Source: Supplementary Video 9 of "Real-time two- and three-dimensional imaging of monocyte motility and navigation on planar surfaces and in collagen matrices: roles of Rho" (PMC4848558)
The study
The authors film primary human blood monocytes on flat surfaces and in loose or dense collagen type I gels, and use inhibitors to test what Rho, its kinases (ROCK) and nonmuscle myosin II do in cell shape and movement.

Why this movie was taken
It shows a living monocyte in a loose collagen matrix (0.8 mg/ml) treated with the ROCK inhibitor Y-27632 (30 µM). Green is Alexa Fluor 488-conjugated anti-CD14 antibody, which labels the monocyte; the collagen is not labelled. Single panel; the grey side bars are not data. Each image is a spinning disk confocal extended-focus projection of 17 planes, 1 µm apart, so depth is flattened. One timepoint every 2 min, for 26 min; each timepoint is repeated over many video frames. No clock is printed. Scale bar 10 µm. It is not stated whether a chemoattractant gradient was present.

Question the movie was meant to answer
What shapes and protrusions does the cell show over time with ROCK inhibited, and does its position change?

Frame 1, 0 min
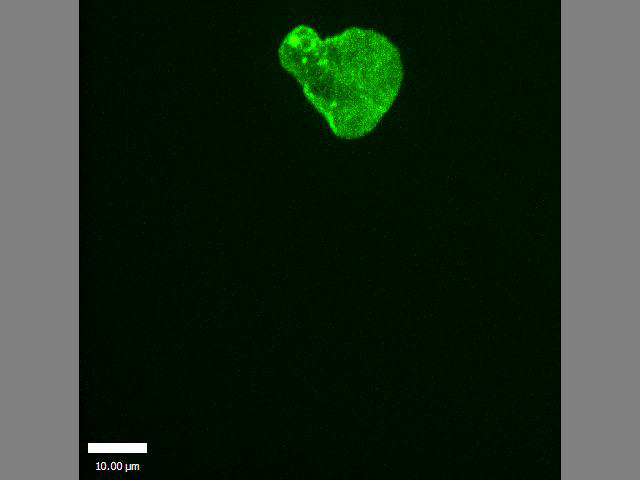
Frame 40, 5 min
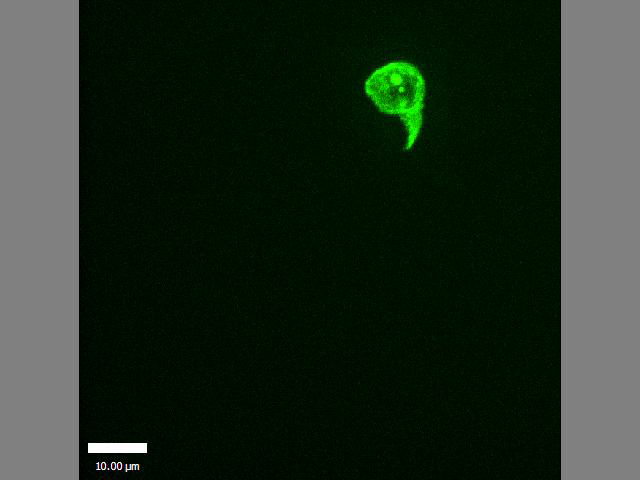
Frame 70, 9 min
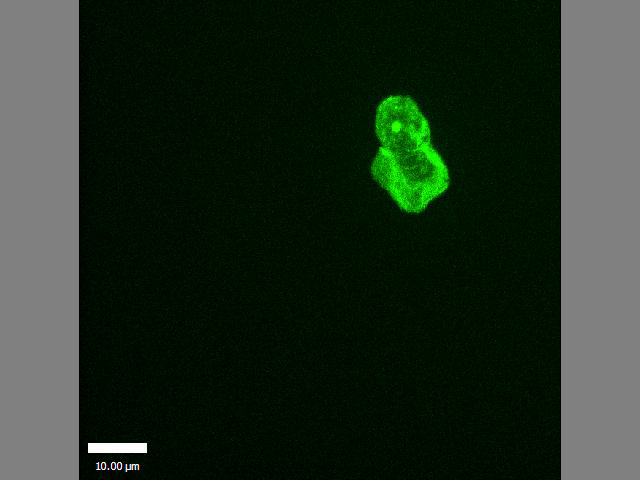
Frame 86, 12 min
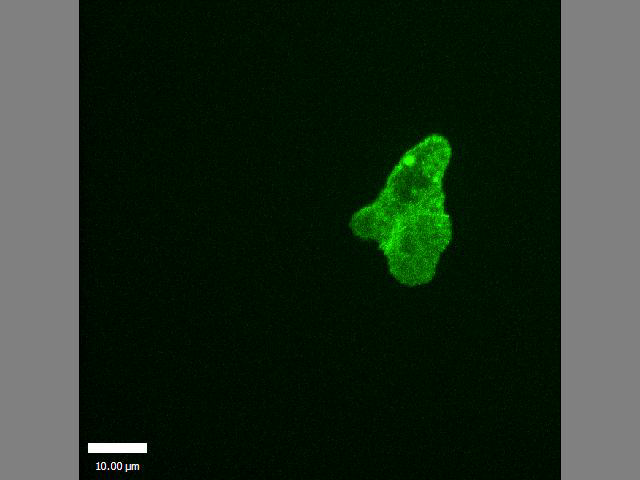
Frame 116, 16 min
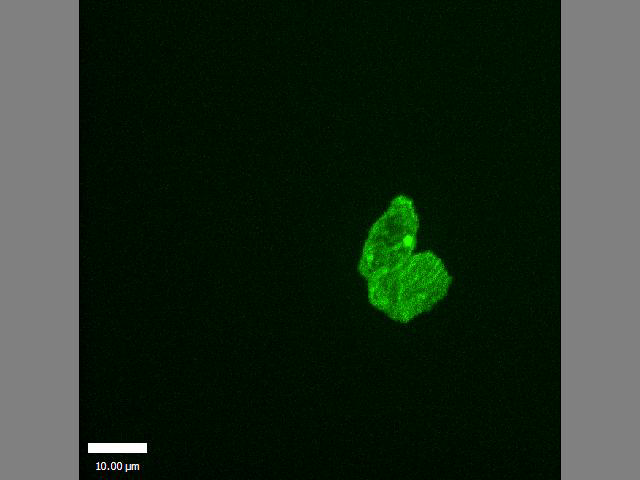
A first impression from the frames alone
The 'narrow process' at 6 min may be a thin sheet seen edge-on. Seen: at 6 min the cell is a smooth round body with one thin, bright, curved process that has a slightly serrated side. One timepoint later a fan about 12 µm wide occupies that site. Unlike the other compact states (4 and 18 min), this body shows almost no folds, although the footprint has shrunk to about a third. Inference: part of the missing area may be a sheet standing upright in depth, so the cell could have been sheet-led throughout, and the apparent switch from spike to fan could be rotation of a plate. The companion 3D views at 8, 12 and 14 min, which show thin plates at sharp angles to the body, make this plausible. It would change the reading of 'tapering' shapes under ROCK inhibition. Alternatives are a real narrow protrusion or a retraction remnant.

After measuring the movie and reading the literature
The monocyte's narrow spike is probably an edge-on sheet
A thin bright spike on a crawling immune cell is probably a broad leaf-like sheet seen from its edge, although depth was never shown at that moment, and the paper itself already gives this as the general meaning of 'comma-shaped' cells.

The test that would settle this, the depth of the spike at 6 min, cannot be run: no stack or 3D view of that moment is supplied. What follows is inference about one event in one cell.

A monocyte with its Rho kinases blocked shows one thin curved spike at 6 min. The spike is real: it tapers from 3.7 to 1.0 µm and coincides with the smallest footprint of the movie, 104 µm² against 153 at 4 min and 180 at 8 min. Parts of the first description are weaker. The "third" holds only against 0 min, the serration is under 0.1 µm, a texture score does not confirm a smoother body, and the next fan lies mostly beyond the spike's tip.

An edge-on sheet is the best reading, at about 0.8. Three of three renderings of this cell, at 8, 12 and 14 min, show thin plates at steep angles. The spike is as bright as the ridges seen at 8 and 10 min and brighter than the flat fans at 8 and 12 min. That clue is not specific: a compact rear knob on another cell is equally bright.

The stronger evidence is a paired recording of untreated cells on a flat surface. In projection one cell goes from fan (40 s) to spike (55 s) to fan (75 s); its area runs 224, 125, 281 µm² and its signal falls by 37% and returns. The 3D view shows a broad sheet at the spike stage. Of three spike episodes noted in the first 285 s, in two cells, one is clearly a sheet, two are compatible but less clear, and none contradicts. These controls lack both drug and gel.

A true narrow protrusion remains possible. A trailing tail is less likely: such tails occur with the drug on flat surfaces, but the paper reports none in gels without floor contact, and the spike points the way the cell later moves. Whether one sheet rotated or a new one grew is untested, since the control's change took about 20 s and this movie samples every 2 min.

The idea is not new. The authors write that blades rotated towards an orthogonal plane look comma-shaped in projection, and cite this movie for comma-like and fan-like shapes. Fig. 3C shows the control; Fig. 6B starts at 8 min. Sheets hard to see in projections were later reported in neutrophil-like cells.

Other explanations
1. Truly narrow protrusion or pseudopod: about 0.12. For: it tapers, and a compact non-sheet knob can be equally bright. Against: the three renderings of this cell show plates. Needed test: depth at 6 min, not available.
2. Retraction remnant or trailing tail: about 0.05. For: smallest footprint; Y-27632 gives long thin tails on 2D surfaces (Fig. 2A,D). Against: the paper says such tails were not seen in loose or dense gels except when cells touched the chamber floor (floor contact of this cell is unknown); the process points the way the cell later moves (centroid y 16 to 64 µm, 6 to 26 min), and the next fan lies just beyond its tip.
3. Part of the cell outside the 17-plane stack as main cause: about 0.02. Clipping cannot be excluded, but the control shows the same signal drop.
4. Imaging artefact: under 0.01. The image is constant with clean breaks at frames 40 and 55.
Separately, the fan at 8 min may be a new sheet rather than the same one turned; this is untested.

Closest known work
PMC4848558 (source, opened): same explanation, same movie cited as a comma-like example. Only the missing 6-min 3D proof differs; nothing conceptual is left as new.
PMC5614560 (opened as passages): pseudopods of HL-60 neutrophil-like cells in collagen and on glass are thin (<0.75 µm) free-standing sheets and rosettes, "not easily identified in two-dimensional projections". Same projection pitfall; differs in cell type and in using lattice light sheet; no ROCK inhibition in the passages read.
PMC8042924 (not opened; search opening only): Rac1-induced untemplated lamellar ruffles.

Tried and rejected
Brightness as proof of a sheet: rejected after a compact rear knob reached the same level (up to 239).
Total projected signal as a measure of hidden area: rejected, because it falls with footprint in the known control too; kept only as a comparison.
Edge serration: too small. Texture score for 'few folds': does not discriminate.
3D surface area or depth at 6 min: impossible, no stack or rendering supplied.
Searching Videos 3/4 for a counterexample (a spike that is a rod in 3D): none seen among 3 episodes in the first 285 s, by eye; later timepoints not surveyed.

